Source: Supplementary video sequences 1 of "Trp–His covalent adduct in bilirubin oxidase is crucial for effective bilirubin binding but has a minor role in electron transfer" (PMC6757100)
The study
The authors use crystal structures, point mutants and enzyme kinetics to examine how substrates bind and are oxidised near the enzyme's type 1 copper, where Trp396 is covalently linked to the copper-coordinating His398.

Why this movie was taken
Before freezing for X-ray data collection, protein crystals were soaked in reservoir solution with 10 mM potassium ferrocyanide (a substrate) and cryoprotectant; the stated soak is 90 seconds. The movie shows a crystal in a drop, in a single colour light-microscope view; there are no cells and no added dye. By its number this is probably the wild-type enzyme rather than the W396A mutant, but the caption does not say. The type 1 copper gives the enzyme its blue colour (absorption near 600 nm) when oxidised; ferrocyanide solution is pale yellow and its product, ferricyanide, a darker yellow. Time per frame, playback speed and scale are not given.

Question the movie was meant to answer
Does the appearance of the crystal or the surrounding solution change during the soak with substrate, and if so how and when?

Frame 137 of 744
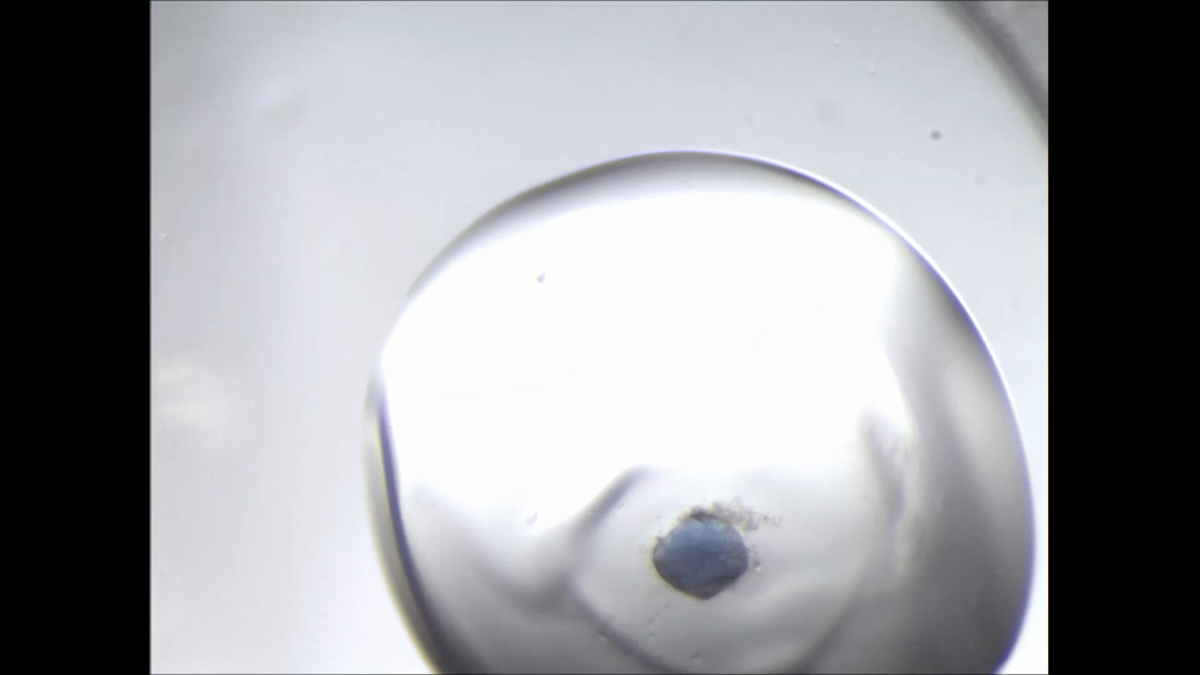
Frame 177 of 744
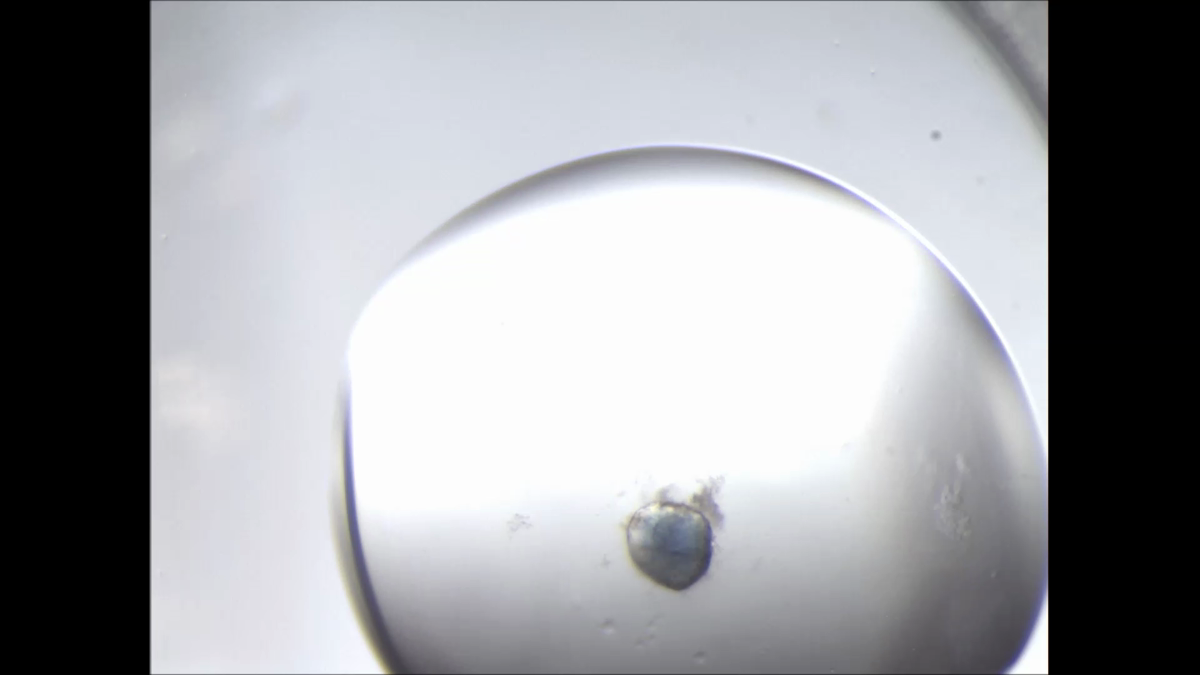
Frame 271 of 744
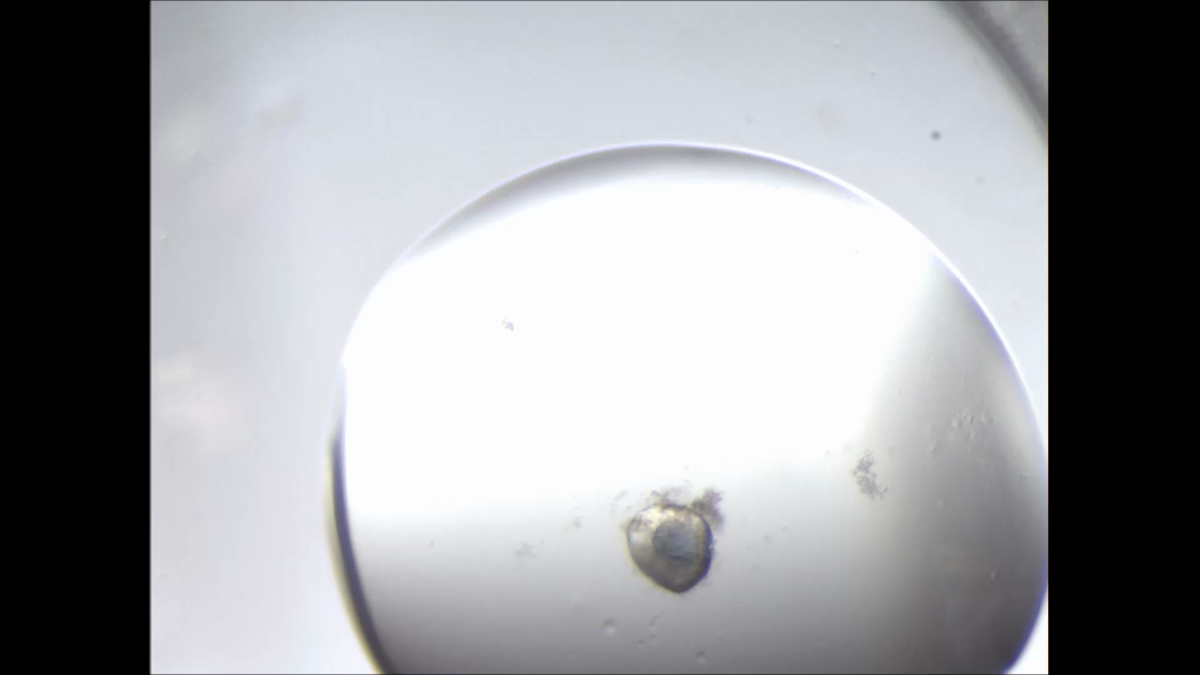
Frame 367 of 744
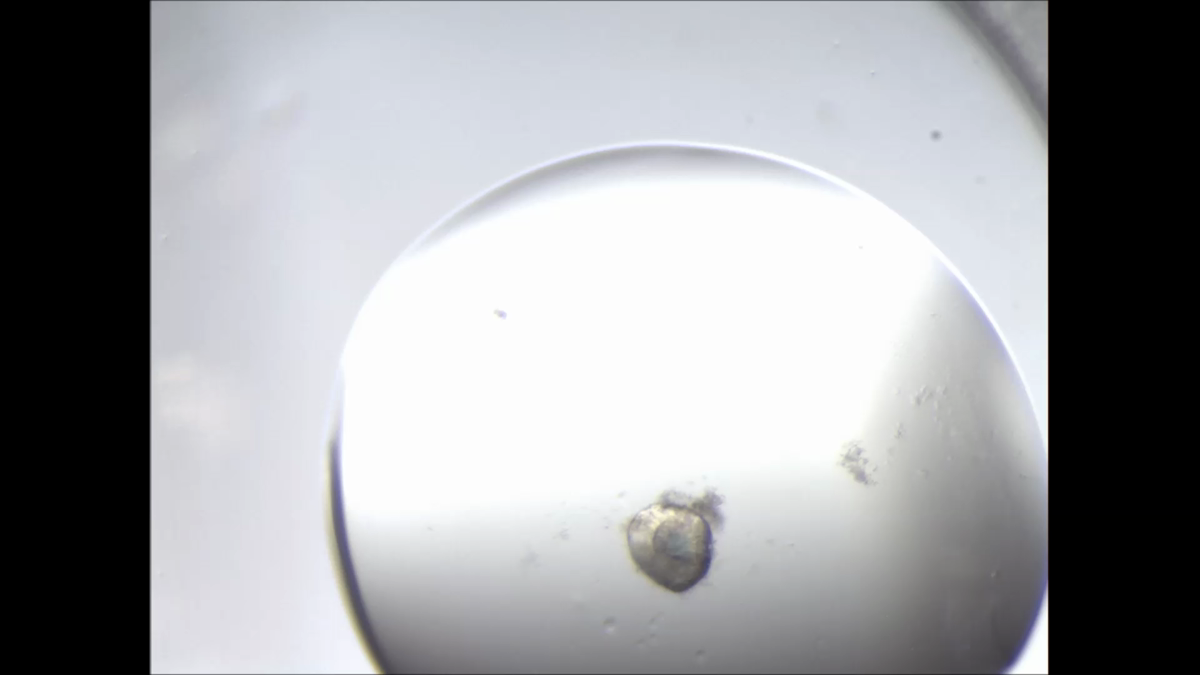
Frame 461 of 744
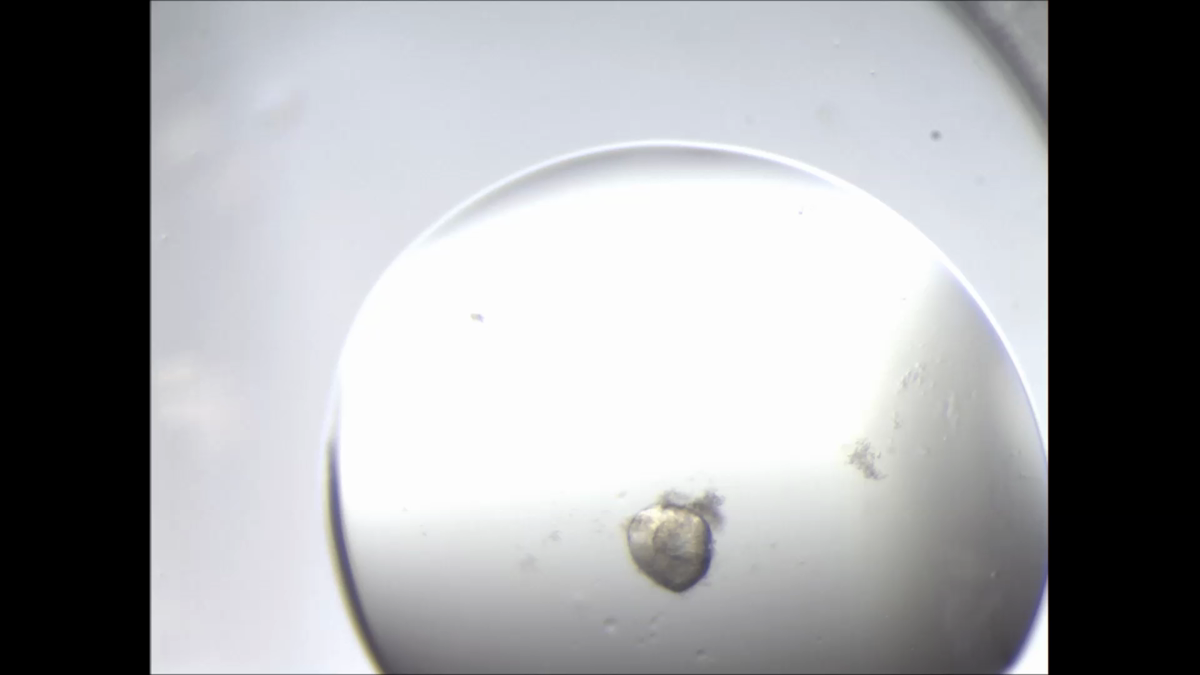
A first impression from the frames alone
Type 1 copper colour is lost as a shrinking core, with no visible recovery. Frames: the crystal is blue across its body before liquid is added and still at 137. Its flanks are paler at 167-177, and the blue then contracts into a core and fades to yellow-brown while the crystal lies still. Inference: ferrocyanide entry through the solvent channels, slowed by consumption at the coppers, would give an inward reduction front. If so, the centre and rim of a crystal frozen mid-soak would be in different redox states, so a single soak time would average mixed states. Part of the first paling coincides with rotation to a new face.

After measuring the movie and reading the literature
Blue copper colour fades from rim to core
In the one crystal that could be measured, adding an iron-cyanide substrate made the blue of bilirubin oxidase disappear from the outside inward over about 50 seconds instead of fading evenly, so freezing halfway would probably catch two states of the enzyme at once.

What is missing comes first. There is one measurable crystal, no soak without ferrocyanide, no spectrum and no scale. The pattern is seen; its chemical cause is inferred, and the claim that the coppers slow the front is undecided.

Bilirubin oxidase crystals are blue because their type 1 copper is oxidised. The paper soaked crystals in ferrocyanide for 90 s before freezing and says the blue was gradually lost. The first reader saw it shrink to a core. That is correct in this crystal.

Images are about 2 s apart, so about seven frames are one second. Colour is constant before addition. The crystal turns until frame 163, then lies still to within a pixel. I followed the blue remaining at each place, scaled to its own range. About 19 s after addition the rim had lost 96% of the blue it had at frame 181 and the core 36%; the core was nearly clear by 48 s. In the red channel alone, 20 of 20 outer blocks half-cleared before all 11 central blocks, and two colour ratios agree. A simulated even fade kept its outline, while the real one shrank about threefold. No blue returned. The weaker green-to-red ratio is uneven near its noise.

Two corrections: the round outline around the core persists after the blue has gone, so it belongs to the crystal's shape, and paling before frame 177 is mixed with rotation.

The best explanation is ferrocyanide entering from the surface and reducing copper as it arrives. Whether copper consumption slows it is open. My estimate that copper outnumbers ferrocyanide, and fast turnover in solution, favour it. A flat front fits the core best in most tests, but a spherical front is sometimes no better than plain diffusion. A front moving along the viewing axis would look similar.

The warning about mixed states concerns short soaks, about 10-40 s. The authors froze at a time matching the video's end, some 35 s after the core cleared, and report a reduced copper cluster, so their structure is not undermined if that crystal behaved alike.

The mutant movie cannot test repetition. The nearest work I opened models surface-first entry into another enzyme's crystals; mixed redox states are a stated concern. What remains new is a timed film of the effect in one blue copper enzyme crystal: a clear example of a known kind.

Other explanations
1. Even fade seen through a crystal with thin edges. AGAINST: scaled rim and core still separate, and 20 of 20 outer blocks (red alone) lead all central ones; simulation keeps a constant outline. 3%.

2. Front mainly along the line of sight, from top and bottom faces, so thin places finish first. FOR: the slab front fits best in most cases. Still surface-inward, but then the lateral core maps thickness and not lateral penetration. Needs a side view. 35% as dominant geometry.

3. Plain diffusion, or slow mixing of the added drop, with no slowing by consumption. FOR: equal or slightly better in some spherical fits. AGAINST: worse in most slab fits. 45-50%; not excluded.

4. Rotation, focus, debris. AGAINST: still from 177. Contaminates 137-177. 2%.

5. Yellow ferricyanide masking blue. AGAINST: red alone gives the same order. 2%.

6. Cryoprotectant or pH changing the T1 colour. No control. AGAINST: reported reduced cluster. 5%.

7. Oxygen supply from outside. It would keep the rim blue longest, opposite to what is seen. <2%.

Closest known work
Nearest: PMC8562667 (opened), ceftriaxone entering beta-lactamase microcrystals; calculated occupancy is high near the surface and low in the centre early on, and depletion by binding is named as a refinement. Same: surface-first reaction in an enzyme crystal. Differs: modelled from X-ray occupancy with ligand in large excess, not imaged.

PMC6757100 (source, opened): same movie and chemistry; no spatial order.

PMC5708527 (opened): warns that metalloprotein structures can average mixed redox states and that uniformity is seldom verified; reports uniform electrochemical reduction of a hydrogenase crystal. Same concern; no front in the passages read.

PMC4079544 (opened in part): by title, binding time linear in crystal size. PMC12135974 (opened in part): crystal spectroscopy methods. Geremia 2006: seen only as a citation.

What is left as new: a filmed, timed rim-to-core decolouring in one bilirubin oxidase crystal. Nine searches showed no title or abstract describing that; older reports in closed journals could exist.

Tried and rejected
Even-fade simulation: rejected. Consumption against plain diffusion: first fits favoured a front; repeated over three signals, three core sizes and linearised brightness, the answer depends on shape, so I lowered it to undecided. W396A as replicate: unusable even in unsaturated pixels. Frames 137-177 as part of the front: rejected, the crystal turned. Disc outline as the front: rejected. Diffusion coefficient: not attempted, no scale.

